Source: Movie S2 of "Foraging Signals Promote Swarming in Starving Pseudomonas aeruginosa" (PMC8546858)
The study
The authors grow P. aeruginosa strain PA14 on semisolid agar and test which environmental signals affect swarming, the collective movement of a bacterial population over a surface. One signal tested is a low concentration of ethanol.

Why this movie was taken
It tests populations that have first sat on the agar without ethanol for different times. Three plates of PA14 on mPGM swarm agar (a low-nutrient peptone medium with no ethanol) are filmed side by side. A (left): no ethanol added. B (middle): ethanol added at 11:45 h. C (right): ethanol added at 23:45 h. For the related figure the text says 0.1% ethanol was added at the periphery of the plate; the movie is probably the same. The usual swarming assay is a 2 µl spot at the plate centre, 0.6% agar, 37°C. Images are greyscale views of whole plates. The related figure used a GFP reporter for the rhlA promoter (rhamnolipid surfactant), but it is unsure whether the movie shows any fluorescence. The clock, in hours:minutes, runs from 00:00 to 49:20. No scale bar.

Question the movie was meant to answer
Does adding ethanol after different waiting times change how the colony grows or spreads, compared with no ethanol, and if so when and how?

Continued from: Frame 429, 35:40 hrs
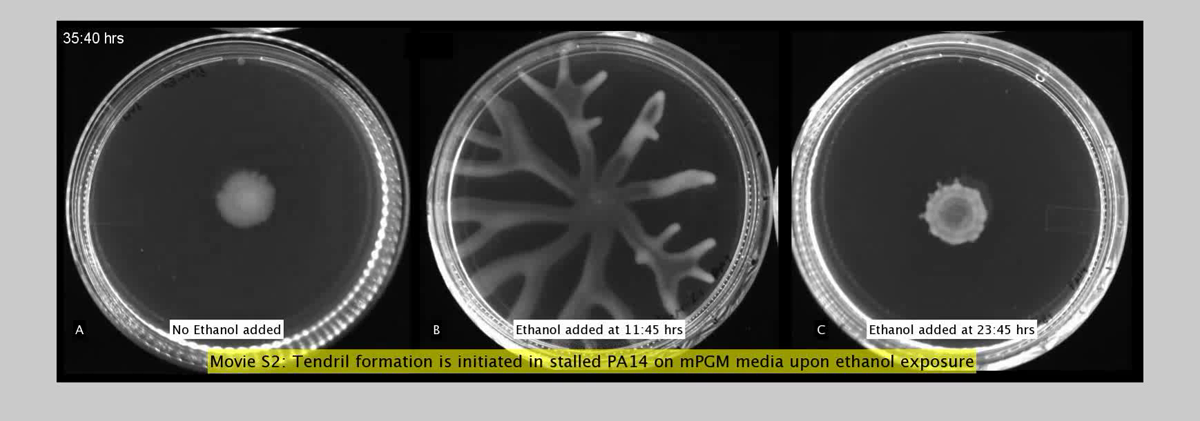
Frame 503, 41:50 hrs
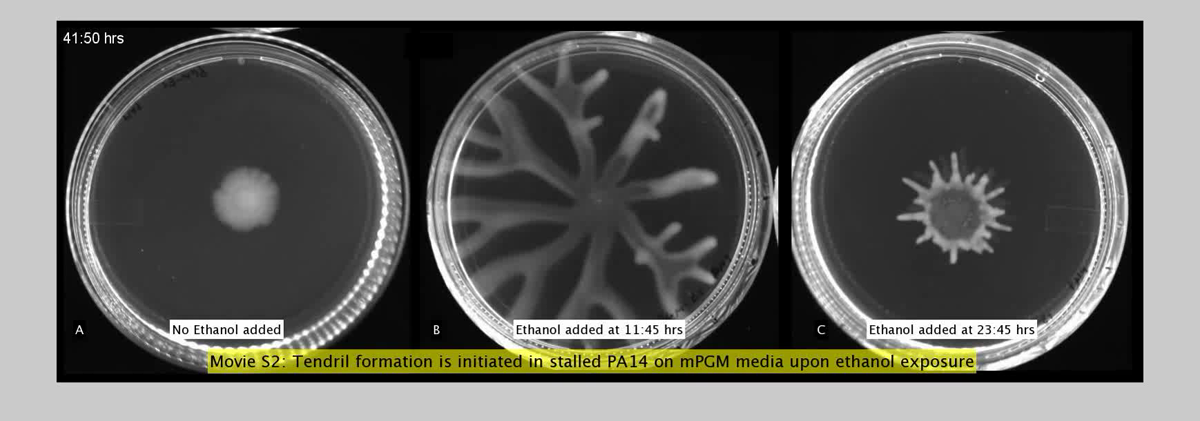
The population in C has now launched a true swarm, though a weaker one than B's. Cells break out at more sites from about 36:00 and around the whole margin by about 37:10, so the condition for leaving is no longer met only locally. About fifteen thin, mostly unbranched tendrils radiate outward, against eight in B. On a 90-mm dish the longest advance roughly 1–1.5 mm per hour until about 39:45. The earliest leader has then almost stopped by 41:50, at about 0.2 mm per hour, while a few later ones still gain 0.5–0.8 mm per hour.

The core dims and broadens as tendrils lengthen, which strengthens the case that resident cells are being drawn outward, though lysis may contribute; small specks inside it remain unexplained. The early slowing probably reflects too little surfactant, fluid or cell supply in an aged colony on drier agar.

B's swarm has nearly stopped. A widens slightly, with deeper lobes but no tendrils.

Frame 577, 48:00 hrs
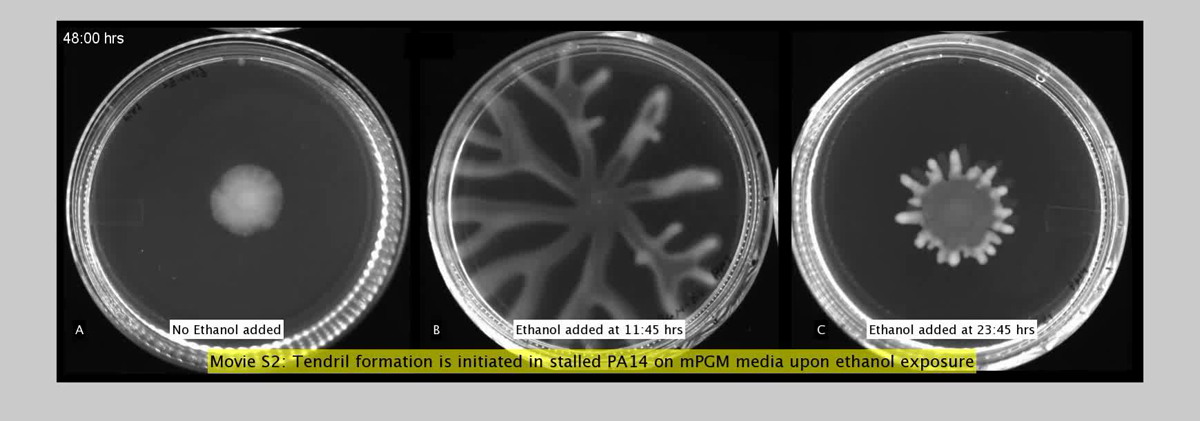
C's swarm has arrested as a front, and its cells now fill out the short tendrils and the gaps between them instead of extending the longest. Over six hours the longest tips hold their positions to within about a millimetre on a 90-mm dish, while the tendrils thicken, brighten and become blunt or club-shaped and some shorter ones creep outward. This fits continued division, or cells piling up behind tips that can no longer wet the agar. The likely limits are surfactant, fluid or drier agar rather than a complete lack of live cells, but the movie cannot separate these.

The dim core widens by roughly a quarter, evens out as its specks fade, and reaches the tendril bases. Because this continues after tip advance has stopped, export into lengthening tendrils cannot be its whole cause, as I had leaned towards; local movement into thickening tendrils, lysis or falling reporter signal could contribute. Its middle also regains about a third of its signal, so cells there are not simply being lost; regrowth is possible.

B's branches stay in place and separate. A widens by about a tenth, still brightest at its centre and tendril-free, so waiting alone has not triggered a swarm within 48 h.

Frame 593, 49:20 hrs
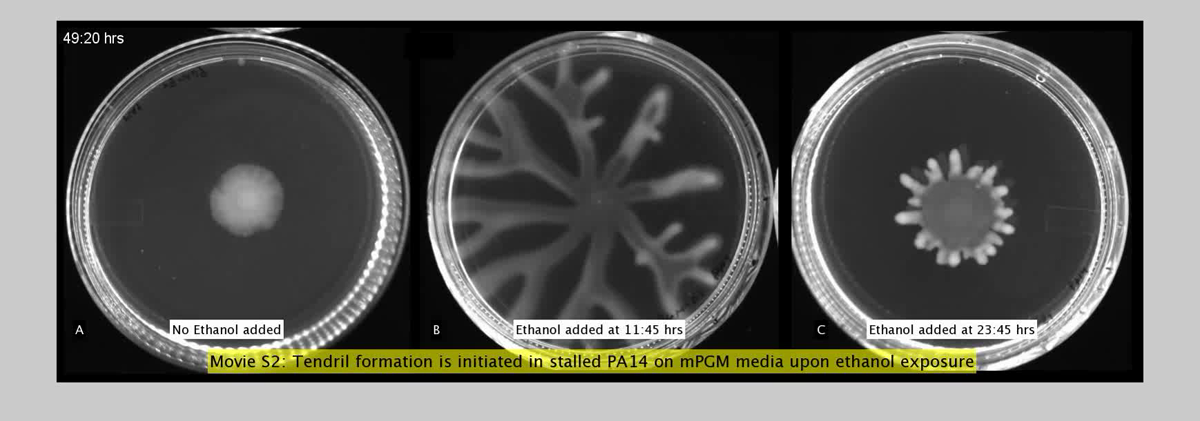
All three populations end the movie without visible rearrangement. B's branches and C's blunt tendrils hold their positions over these 80 minutes, and any further spread of C's dim core into the tendril bases is at the limit of what can be resolved. Tips advancing at even 1 mm per hour on a 90-mm dish would have moved noticeably, so both swarms have essentially arrested as fronts, although cells within them may still be dividing or moving. A remains compact, brightest at its centre and tendril-free.

Across the movie, settled cells swarm after ethanol at either time, but waiting delays and weakens the response: B buds after about 3 h and spreads to the plate margin, whereas C buds after about 11½ h and stops with short tendrils. Both show a first change within about an hour, so the delay in C lies between that change and breakout. Ethanol probably helps cells reach the surfactant and fluid needed for spreading, a reading supported by the companion movie, where erdR and rhlR mutants stay compact on ethanol agar; starvation or drier agar probably limits the older population. With one plate per condition, unequal handling and no visible rhamnolipid readout, that mechanism remains an inference.

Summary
PA14 cells swarm when dense, flagellated populations make enough surfactant, known from other work to be rhamnolipid, to draw a thin fluid film across soft agar. Here, all three populations first grew without ethanol into matched compact colonies, visible from about 01:10 and creeping outward at about 0.2 mm per hour by 11:00.

After ethanol at 11:45, B's core became darker than its rim by 12:25, the colony budded by about 14:55 and had eight tendrils by 19:00. These advanced at roughly 2–3 mm per hour on a 90-mm dish, and one side forked and reached the plate margin from about 27:00. The swarm had nearly stopped by 41:50.

After ethanol at 23:45, C's older colony also responded early, its outer zone brightening by 24:55, but its core dimmed only from about 32:00. It budded at about 35:30 and launched about fifteen short tendrils. These had mostly stopped advancing by about 42:00, then thickened. A, never given ethanol, only widened and became lobed.

Ethanol probably helps cells reach the surfactant and fluid threshold for spreading, but neither was visible.

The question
Yes: ethanol after either wait was followed by tendrils, whereas A had none through 49:20. Waiting delayed and weakened the response: B budded after about 3 h and crossed much of its plate, whereas C took about 11½ h and stalled with short tendrils. The 12:00 frame shows compact colonies, 30:00 shows B swarming while A and C are not, 35:30 shows C's first buds, and 49:20 the outcome.

The movie answers when and how spreading changes clearly for these plates, but only partly establishes cause. There is one plate per condition, no mock-handled control, and ageing cells and drying agar are confounded. Slow ethanol delivery is a weaker explanation, because C's outer zone changed within about an hour. The companion movie supports a cellular response: PA14 swarms on ethanol agar while erdR and rhlR mutants on the same plates stay compact for a day. C also had less time after ethanol, though its front had already arrested.

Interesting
First, the early response and the breakout separate in C. Its outer zone brightens within about an hour, as if growth resumed, but buds come ten hours later, whereas in B the two steps are about two hours apart. I am confident of the timing, not of growth as the cause. A rhlA reporter beside a constitutive one, with viable counts, would show which step stalls.

Second, both cores dim before budding, and C's keeps widening after its tips stop, then partly regains signal. Cell export, lysis or falling reporter signal could explain the loss. The dimming is clear, its cause is not; live/dead staining and labelled cells would separate these.

Third, B's tendrils differ by side: some fork and reach the margin while two stay slow, largely unbranched and bright. C makes more tendrils than B, from a wider colony, and they thicken after arrest. Uneven ethanol, moisture or cell supply, and colony perimeter, could set these patterns; one plate each cannot show it. Even ethanol vapour on replicate plates, aged cells on fresh agar and young cells on aged agar, and rhamnolipid added to stalled tips would test this.

